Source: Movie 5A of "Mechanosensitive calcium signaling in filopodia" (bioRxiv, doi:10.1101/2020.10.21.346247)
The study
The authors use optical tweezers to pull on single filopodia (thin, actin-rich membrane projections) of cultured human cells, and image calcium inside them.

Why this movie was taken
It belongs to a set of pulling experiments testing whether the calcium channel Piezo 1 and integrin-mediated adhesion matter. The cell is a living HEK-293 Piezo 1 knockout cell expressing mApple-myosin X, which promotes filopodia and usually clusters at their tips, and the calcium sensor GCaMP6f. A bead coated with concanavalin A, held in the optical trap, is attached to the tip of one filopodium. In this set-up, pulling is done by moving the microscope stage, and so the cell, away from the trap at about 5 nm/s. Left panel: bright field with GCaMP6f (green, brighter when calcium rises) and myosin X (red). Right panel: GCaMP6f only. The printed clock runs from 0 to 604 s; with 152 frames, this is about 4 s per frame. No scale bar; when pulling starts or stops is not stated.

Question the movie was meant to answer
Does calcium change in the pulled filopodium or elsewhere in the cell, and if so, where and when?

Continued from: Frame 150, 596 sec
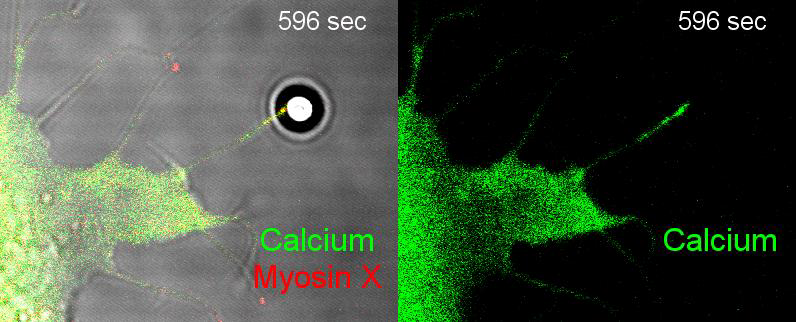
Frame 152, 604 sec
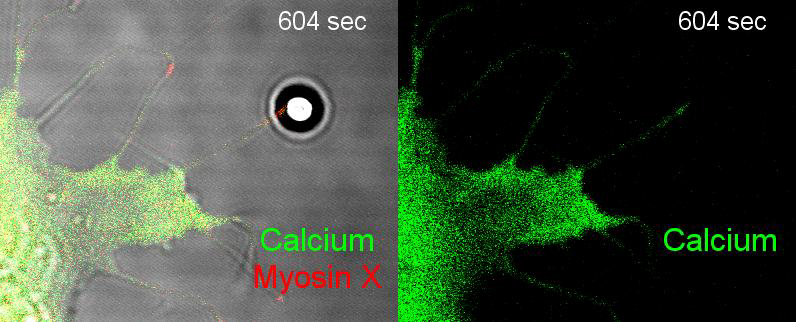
The held filopodium ends its last calcium pulse within about 8 s. At 600 s GCaMP6f shrinks to a compact spot at the bead while the shaft lights more evenly toward the cell, as expected if calcium entering near the tip spreads along the tube. By 604 s both are faint, while myosin X stays beside the bead, so channel closure and clearance again fit better than lost focus. The lobe shows no matching surge, and the bead holds still.

On the branched filopodium, the two myosin X spots near the junction merge into one elongated patch by 604 s, with no calcium flash.

Over the movie, the held filopodium pulsed repeatedly near its bead, while the only convincing large rise elsewhere was the one at 472 s in the lobe and its neighbouring filopodia. Calcium entry here therefore does not need Piezo 1. The first 70 s, when the cell slid away but the bead did not move, serve as a low-load baseline and held no clear pulse; signal at the bead end began at 80–84 s, just after the bead started to move. Load is thus a likely trigger for the onset, but pulses went on after the stage stopped near 300 s, so ongoing stretching is not needed to keep them going.

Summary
The Piezo 1 knockout cell holds the bead through one filopodium, an actin-cored membrane tube. Filopodia lying on the substrate slide steadily away from the bead from the start until about 300 s, then stop, which shows when the stage moves. The bead stays put for about 70 s, so the held filopodium is probably giving up slack, then moves toward the cell, by about half of the cell's total shift at 300 s, as load builds. GCaMP6f in the tube is faint at first, brightens at the bead end from 80-84 s, and flashes at 120, 128 and 144 s. Further pulses come at 224-232, 260, 268-272, 280-292, 336, 348, 364-368, 396, 408, 420 and 452 s. A long phase runs from 468 to 504 s, and later pulses come at 528-532, 572 and 596-600 s. Most are strongest at the bead and weaken toward the cell, as expected if calcium enters distally, spreads and is cleared. At about 304 s, as the stage stops, the bead jumps toward the cell and then stays nearly still, yet pulsing continues. At 472 s the lobe rooting the held filopodium flares for about one frame. The cell meanwhile withdraws its side protrusion and later rebuilds a broad lobe, probably through actin remodelling, and its free filopodia bend, fold and retract.

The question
The movie answers largely yes. Calcium very probably rises repeatedly in the held filopodium, mainly at the bead end and often along the shaft, from 80-84 s (clearly from 120 s) to 600 s. Many pulses last one frame, and a 0.5 s recording of the same cell (Movie 5B) shows one of about 1.5 s that this movie misses, so the count here is a minimum. Free filopodia generally do not pulse with it. Elsewhere, the convincing large rise is the lobe's at 472 s, which includes neighbouring filopodia and largely ends by 476 s, although the root shared with the middle filopodium stays active to about 500 s. Piezo 1 is therefore not required. Timing supports load as the trigger: no clear pulse occurs while the bead is undisplaced, and tip signal begins within about 15 s of its first movement. This is one onset, force is not shown, the bead's height also changes then, and the sensor has no volume reference. In the same study, a bead riding on an unloaded filopodium gives no flash in that filopodium, though a free one flashes late (Movie 1), and a filopodium pulled in calcium-free medium stays dark along its shaft (Movie 7), which favours entry from outside. The channel is not identified here; L-type channels promote calcium entry at myosin X filopodia tips in cancer cells [PMC5146291] and are a candidate.

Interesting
1. Pulses continue for 300 s after the stage stops and the bead jumps toward the cell. Held tension, cell-generated pulling, or channel gating and clearance may set the rhythm. I am confident of the timing, less of the cause, because the jump could be a slip from the trap or a tug by the cell. Record force with fast imaging, and release the filopodium deliberately to see whether pulsing stops.

2. The 472 s flare follows a pulse in the held filopodium. In Movie 5B the held tip and shaft light at about 467 s, the shared root at 468.5 s, the middle filopodium at 469 s and the lobe at 470 s. Calcium, or a signal it triggers, may travel inward and be amplified by store release or further entry. I am fairly confident of the order, but it is a single event. Deplete stores, or uncage calcium in one filopodium, and see whether the lobe follows.

3. Myosin X shows no clear cluster at the bead at 0 s but gathers there after about 400 s, and is distinct by 560-604 s even when GCaMP6f is low. Load or the bead contact may trap it and strengthen the actin-membrane link. I am moderately confident, as focus and bleed-through may contribute. Compare pulled with unpulled bead-bound filopodia, using a membrane marker and a cargo-binding mutant of myosin X.

